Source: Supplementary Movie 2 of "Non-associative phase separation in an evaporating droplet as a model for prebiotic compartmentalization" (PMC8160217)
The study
The authors let small water droplets containing two neutral polymers, polyethylene glycol (PEG) and dextran, dry on clean glass, and study what evaporation does to the polymers and, in other experiments, to added DNA or RNA. There are no cells.

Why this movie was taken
It is one of two basic recordings made at different starting compositions. This one is the authors' "Regime 2", 9 wt% PEG and 4 wt% dextran; the other is 5 wt% PEG and 10 wt% dextran. No nucleic acid is mentioned. Left panel: bright field. Right panel: fluorescence, with FITC-dextran (green) marking dextran and Rhodamine B (red) used to mark PEG. The methods give a 0.5 µL droplet, 22 °C and 55–65% humidity. Printed clocks run from 0 to about 247 (no unit printed; almost certainly seconds), about 2 s per frame. The paper does not say whether both panels show the same droplet. Scale bar 500 µm.

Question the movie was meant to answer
Does the distribution of the two polymers change while the droplet dries, and if so where, when and in what form?

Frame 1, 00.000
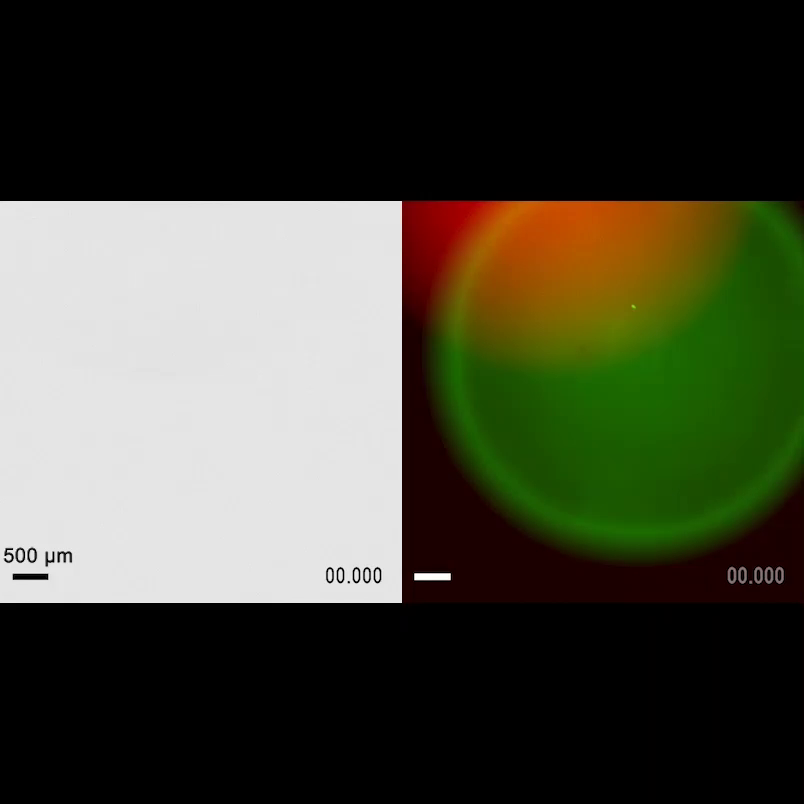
This is a cell-free model: two neutral polymers, PEG and dextran, dissolved in a water droplet on glass. In other work, these polymers mix when dilute but separate into PEG-rich and dextran-rich liquids above a threshold concentration, because contacts between unlike chains are unfavourable. Drying can push the mixture towards that threshold, and a thin droplet usually loses water fastest, relative to its local volume, at its edge. The movie asks whether the polymers redistribute as water leaves, and where; this starting mixture holds more PEG than dextran.

No separated polymer phase can be identified yet. FITC-dextran signal fills a broad, blurred disc with a brighter rim but no distinct dextran-rich droplets. That rim alone does not show enrichment, since defocus could produce it. The Rhodamine B patch spreads past the disc's outline, so it is more likely stray or out-of-focus light, perhaps from droplet placement, than a PEG domain; the dye is also only an indirect marker of PEG. Bright field shows no clear droplet edge or internal interface, and a disc over 5 mm wide is large for 0.5 µL. The droplet may therefore still be arriving or out of focus, making this an uncertain baseline.

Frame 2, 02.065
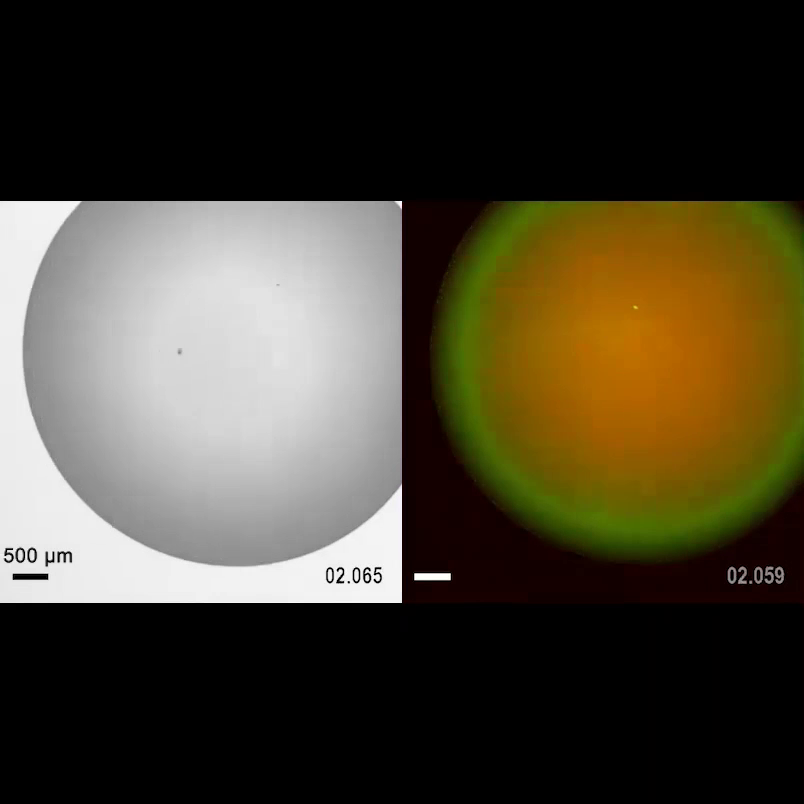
The droplet is now a settled cap on the glass with a sharp, smooth contact line, and no separate polymer phase is resolved in its interior. A few faint FITC-dextran specks already dot the extreme edge, so demixing there may just be starting. Bright field shows only gradual shading, as a curved surface would give, with a couple of isolated specks. The earlier doubt about the disc's size eases: its roughly 6 mm footprint now appears in both panels, though it still seems large for 0.5 µL.

Rhodamine B now fills the middle and fades outward, leaving a peripheral band where FITC-dextran dominates. In about 2 s a polymer diffuses only some tens of micrometres at most, so this millimetre-scale change probably reflects the end of droplet placement, mixing flow or a change in illumination, not PEG migrating inward. The dextran-dominated band could be early edge enrichment, but it resembles the rim seen at the start, and cap thickness and optics could also produce it. This frame is the better baseline.

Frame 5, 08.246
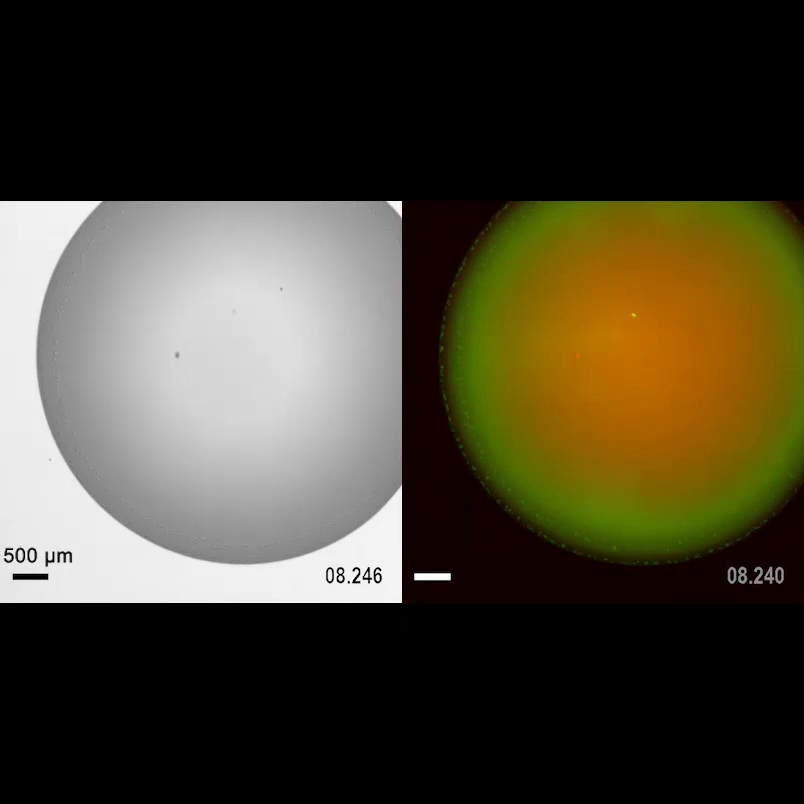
The two polymers have begun to separate at the droplet's edge. In bright field, an arc of tiny refractile beads, barely visible by 4 s and clear by 8 s, forms about 0.3 mm inside the contact line; matching FITC-dextran puncta dot the periphery. These are probably dextran-rich droplets nucleating in a PEG-rich liquid, because relative water loss is fastest where the cap is thin and local concentration crosses the demixing threshold there first. Their dextran signal and growing visibility make dust unlikely.

The contact line also retreats about 0.2 mm on one side while barely moving elsewhere. Interior specks hardly shift, and a particle is left outside on the glass, so this is real, uneven dewetting rather than stage drift. The dextran-dominated band broadens smoothly inward, which could reflect redistribution or changing thickness and Rhodamine B brightness. The interior shows no resolved droplets.

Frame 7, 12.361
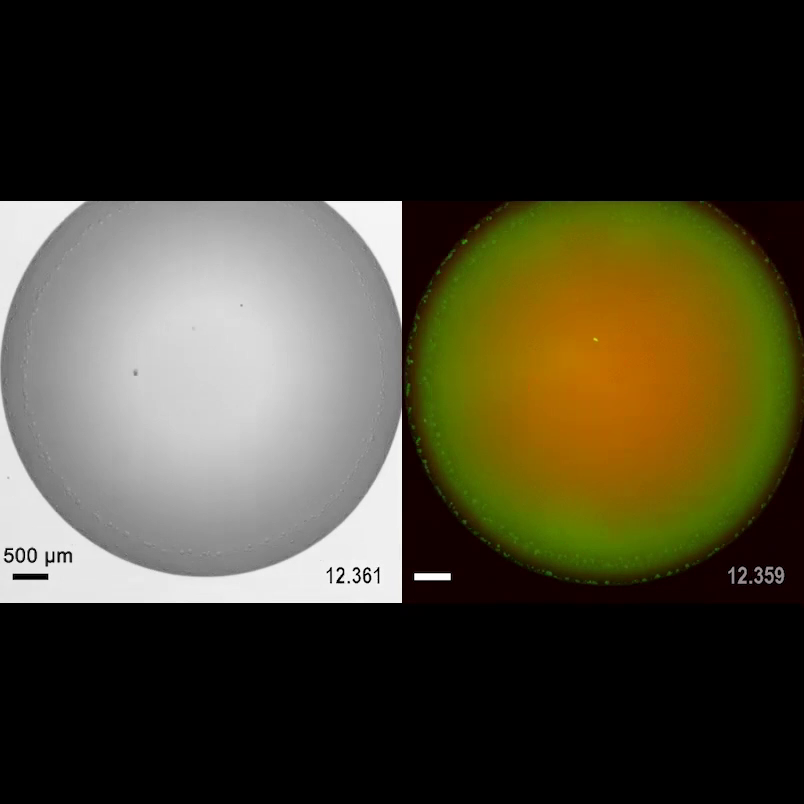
Demixing is advancing at the droplet's margin: the dextran-rich droplets have grown, and their ring has moved inward. The fine beads have become fewer, larger and more widely spaced, and the FITC-dextran puncta are brighter and larger, which points to coarsening, probably by coalescence plus continued dextran uptake from the surrounding liquid. Some droplets sit at the contact line itself, others in the inner ring.

The whole field shifts, taking the particle on the glass with it, so that is stage motion. Measured against that particle, the contact line retreats only about 0.1 mm on the two sides I can check, while the bead ring moves inward roughly 0.15 mm. Flow, perhaps driven by surface-tension gradients, could carry droplets inward, but new ones nucleating further in would look similar because individual beads cannot be followed.

A dim, slightly Rhodamine B-tinted margin now surrounds many puncta, possibly dextran-depleted, PEG-rich liquid, though thinness also dims it. The centre remains free of resolved droplets.

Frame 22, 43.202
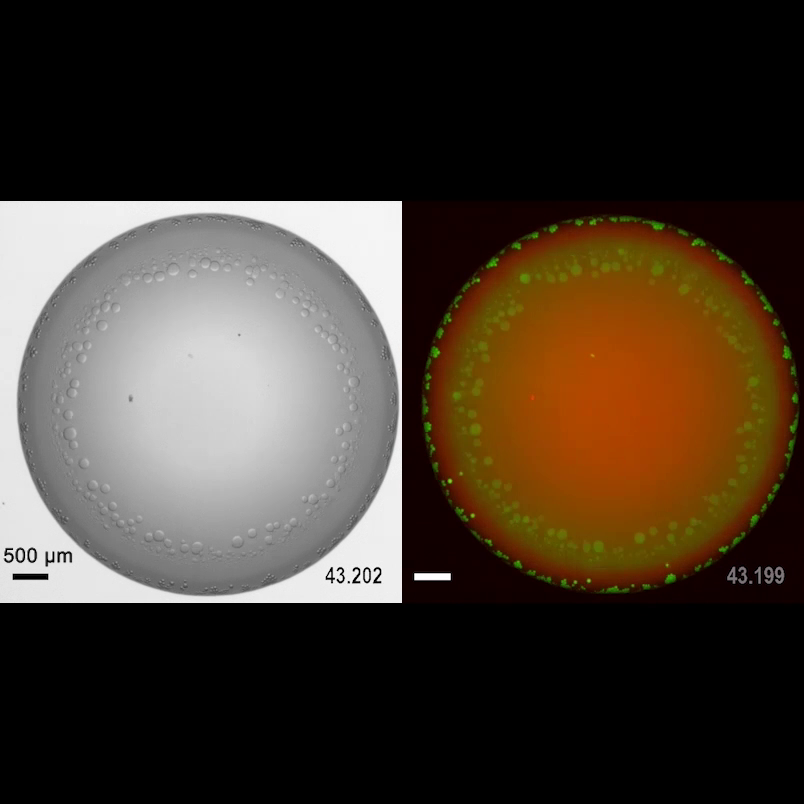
The dextran-rich droplets are now coarsening and being carried inward, while a second population collects as beads at the contact line. Measured against specks fixed on the glass, the ring moved roughly 0.4–0.7 mm and doubled its distance from the edge. A few droplets can be followed moving inward at about 25–35 µm/s, so flow contributes. In other work, PEG enriched at a drying edge lowers surface tension there and drives an inward Marangoni flow (PMC5428518), which could act here. The innermost droplets are largest, about 0.15 mm and round, with finer ones trailing outward, consistent with liquid droplets merging as they travel while new ones form behind.

At the edge, small beads cluster without visibly fusing and stay bright in FITC-dextran, perhaps too viscous to merge. They are not all held there: from about 35 s a few very bright beads, apparently from the rim, cross inward at roughly 60–120 µm/s. Between the populations lies a widening dextran-poor, Rhodamine B-tinted belt, probably PEG-rich liquid. The central tint shifts toward Rhodamine B after 33 s because FITC-dextran signal falls, unevenly between frames, while Rhodamine B stays nearly steady; illumination or bleaching is as likely as dextran loss. The contact line still retreats unevenly, and the centre shows no resolved droplets.

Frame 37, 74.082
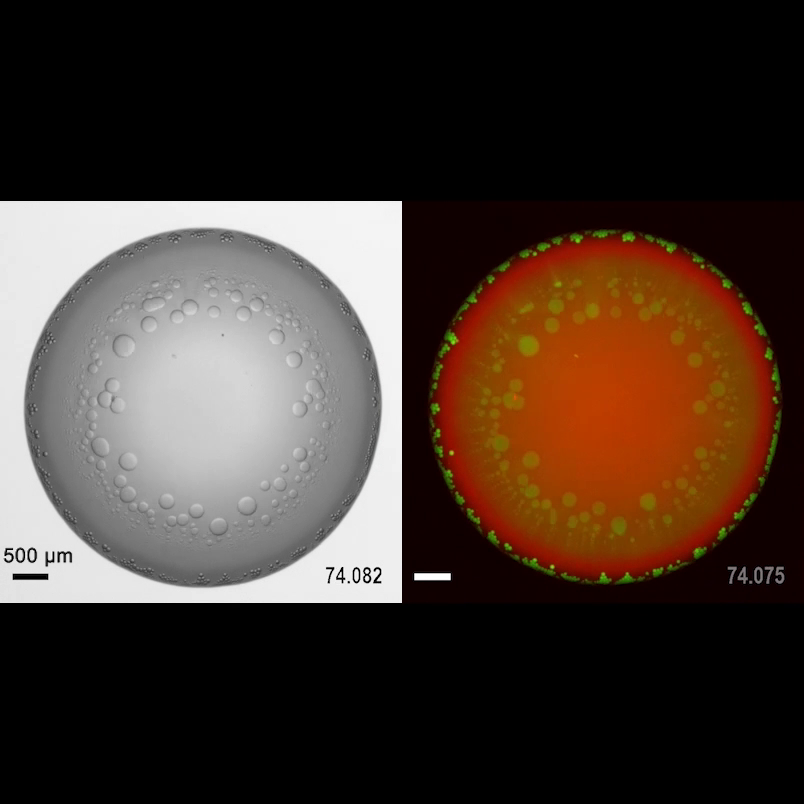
The dextran-rich droplets keep coalescing as they travel inward, and beads leaving the rim now join them. The largest drops span about 0.3 mm, double the earlier size, and they are fewer. A misshapen, recently merged droplet rounded up within about 6 s, and another elongated one is visible now, so this phase is clearly liquid.

Relative to the fixed specks, the front advances about 0.3 mm where the contact line stays put and up to 0.85 mm where it retreats most (about 0.35 mm). Shrinkage alone therefore cannot explain the migration; inward flow probably does, and fine radial streaks of dextran signal outside the ring fit this. Several beads, very bright in FITC-dextran, cross the belt at about 90–200 µm/s, well ahead of the ring; one reaches an inner drop near 62–64 s, which then looks brighter and elongated. Some drops have reached a speck lying on the inner side of the ring, which stays in place.

Most edge beads remain as granular clusters and move with the receding line, leaving no visible dextran outside, so they are not firmly attached to the glass. The Rhodamine B-tinted, probably PEG-rich belt widens to roughly 0.7 mm and brightens by over a third while the centre changes little, so the gain is mostly local. The centre still shows no separate nucleation.

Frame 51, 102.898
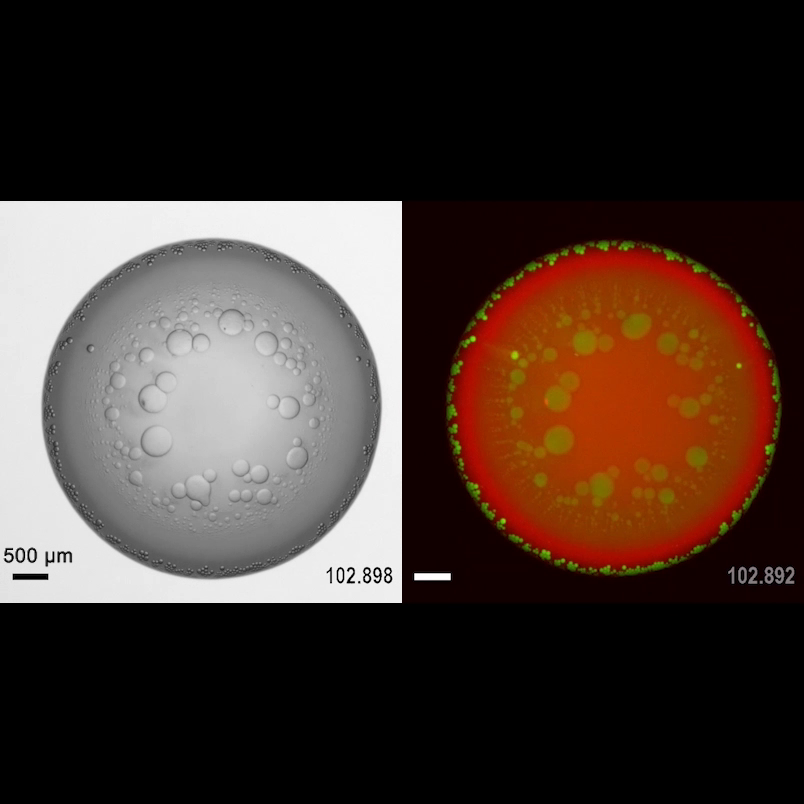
The dextran-rich phase keeps coarsening as it converges on the centre, and the edge clusters keep feeding it. The largest drops reach about 0.45 mm; one pair was a dumbbell near 88 s and round by 93 s, so the inner phase remains fluid. One trackable drop travels about 0.75 mm inward, slowing from roughly 40 to 15 µm/s, perhaps because flow weakens toward the centre or contact with the glass adds drag.

Two more small beads, very bright in FITC-dextran, now cross the Rhodamine B-rich belt. One trails a streak back to the rim and covers about 0.45 mm in the last 2 s, over 200 µm/s. This suggests strong inward flow near the margin, probably driven by surface tension, that takes hold of individual beads while most of the cluster stays.

A speck on the inner side of the ring shows how the drops interact with solids. A merged drop flows over it, so that it lies within the drop's outline from about 76 s, yet it stays put until about 88 s; it is then carried at the drop's trailing edge, probably held there by interfacial tension. The contact line retreats up to 0.25 mm, unevenly; the centre still shows no separate nucleation.

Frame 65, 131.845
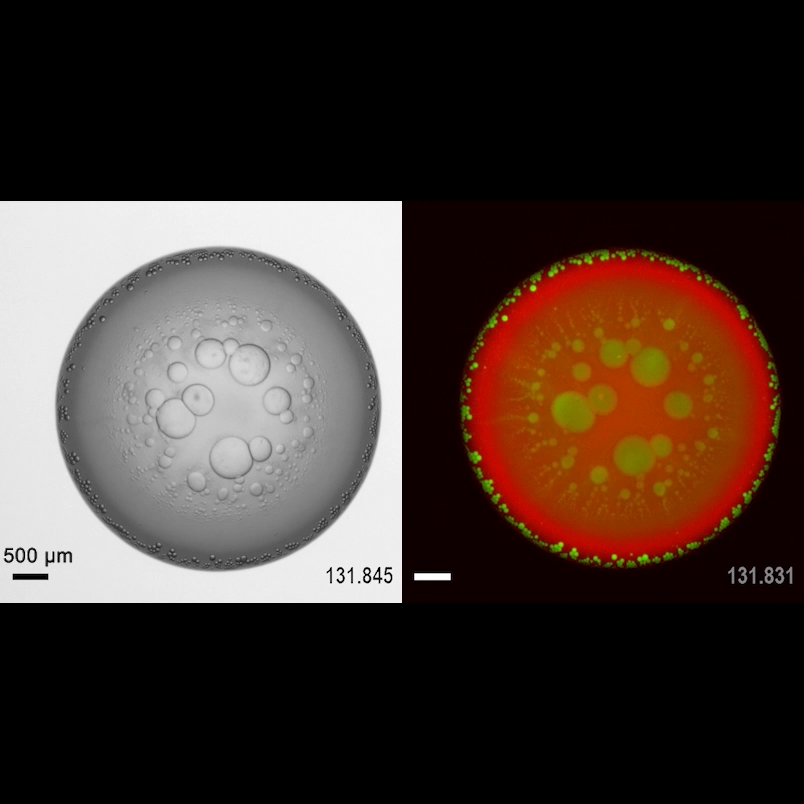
The dextran-rich phase is gathering into a few large central drops, fed partly from the edge. The biggest now span about 0.6 mm, and the drop-free centre has roughly halved to 0.7 mm across, with still no nucleation there. Merged drops round up within seconds, but other pairs stay touching for at least 4 s, perhaps while the PEG-rich film between them drains.

More beads leave the rim. One apparently lingers just inside it for about 4 s, then crosses the Rhodamine B-rich belt within 6 s, over 100 µm/s, suggesting inward flow takes hold after detachment. Another apparently joins an inner drop, which stays unusually bright in FITC-dextran and then seems to merge with a larger one, brighter on that side. This suggests rim beads hold more concentrated dextran, which mixes slowly.

The speck I placed at a drop's trailing surface now lies within its outline after a merger, so it was probably engulfed. The contact line keeps retreating, with the diameter down about 0.2 mm.

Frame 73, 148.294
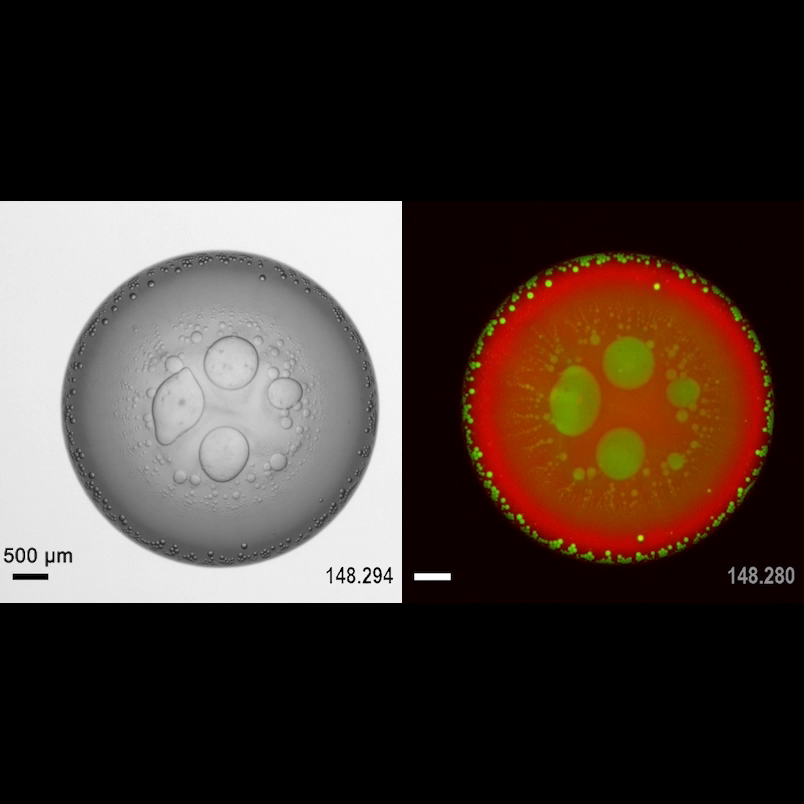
The dextran-rich phase has consolidated into about four main drops, mostly by neighbours merging rather than by further convergence. Three touching pairs fuse, and the rounder drops now span about 0.7 mm. Smaller drops then join them, leaving corners that relax within about 4 s. The left-hand drop, near 1 mm long, is still stretched, apparently by new fusions at its ends. Its uneven FITC-dextran signal suggests that shape relaxes faster than contents mix, though thickness differences could contribute. The engulfed speck survives these mergers inside it.

The drop-free centre has not clearly narrowed and still shows no nucleation, so inward transport there is probably weak.

Another rim bead shows how the edge keeps feeding the interior: it creeps inward at about 10–15 µm/s, then speeds up to nearly 100 µm/s, which supports flow taking hold after it leaves the rim. The droplet's diameter falls another 0.1 mm.

Matching mergers and specks indicate that both panels show the same droplet, although bright field lags fluorescence by up to about 2 s despite nearly equal clocks.

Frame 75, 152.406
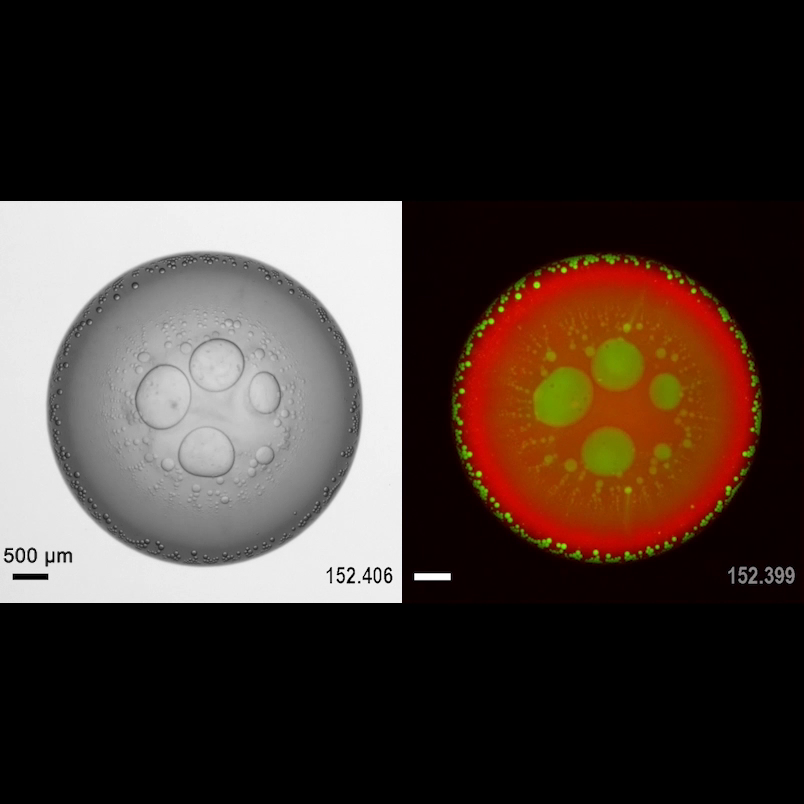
The rim is feeding the interior from opposite sides at once, and this is the best evidence so far for a radial inward flow. Two FITC-dextran-bright beads, one on either side of the droplet, cross the Rhodamine B-rich belt together. Measured from the droplet's centre, each covers about 0.4 mm in the first 2 s, roughly 200 µm/s, then slows to about 100 µm/s as it enters the zone of smaller drops. Such matched speeds argue against chance drift. The flow is probably driven by surface tension and strongest across the belt, weakening further in.

The dextran-rich phase still holds four main drops. The left-hand one relaxes from pointed to rounded, about 0.8 by 0.9 mm, after taking up a small neighbour; the right-hand one also absorbs a neighbour and remains oval. The big drops keep their spacing and the centre stays empty, so these mergers are local. The sideways shift is stage motion, because a speck on the glass moves equally. The diameter hardly changes.

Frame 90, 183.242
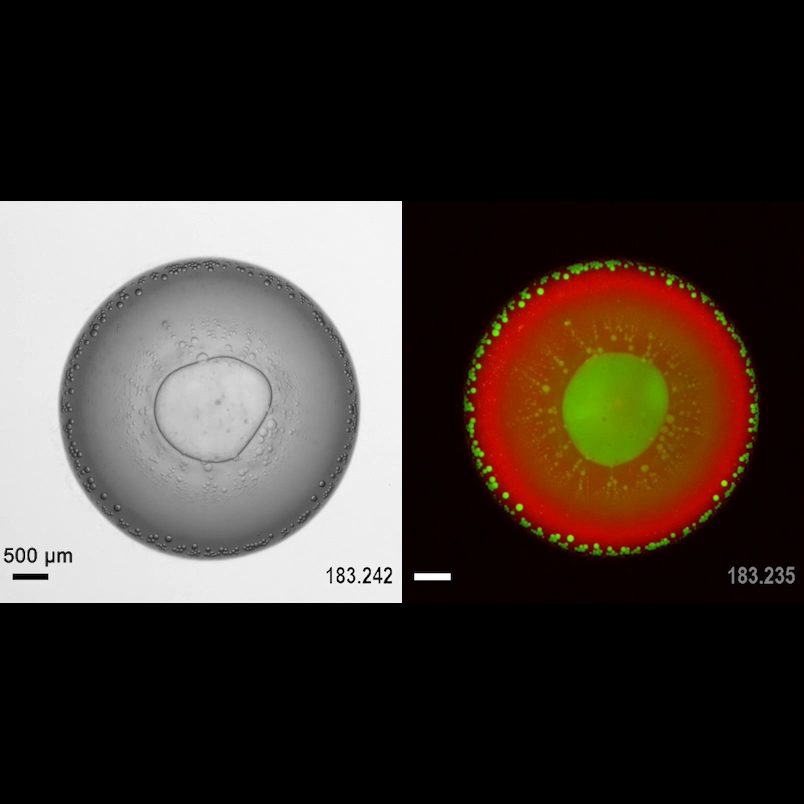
The separated dextran is now collecting into one central drop: the four main drops have fused into a body about 1.5–1.6 mm across. The left and upper drops join by 163 s and the lower one by 169 s. The right-hand drop then stays against the merged body for at least 4 s, probably while the PEG-rich film between them drains, and fuses by 183 s. The centre fills by drops arriving and merging, not by local nucleation: the engulfed speck rides about 0.7 mm inward inside the dextran phase.

The merged drop's footprint is about the four areas combined plus smaller captures. Compact spheres would cover much less, so the drops are probably flattened in the thin film. Stronger but patchy FITC-dextran suggests added thickness, incomplete mixing or concentration by drying. The merged body also carries small, round, dextran-poor spots, visible from about 165 s; they may be bits of PEG-rich liquid trapped during fusion, but bubbles or solid specks are possible.

Fine droplets still line radial tracks towards the core, and rim clusters persist beyond the Rhodamine B-rich belt. The diameter falls about 0.2 mm.

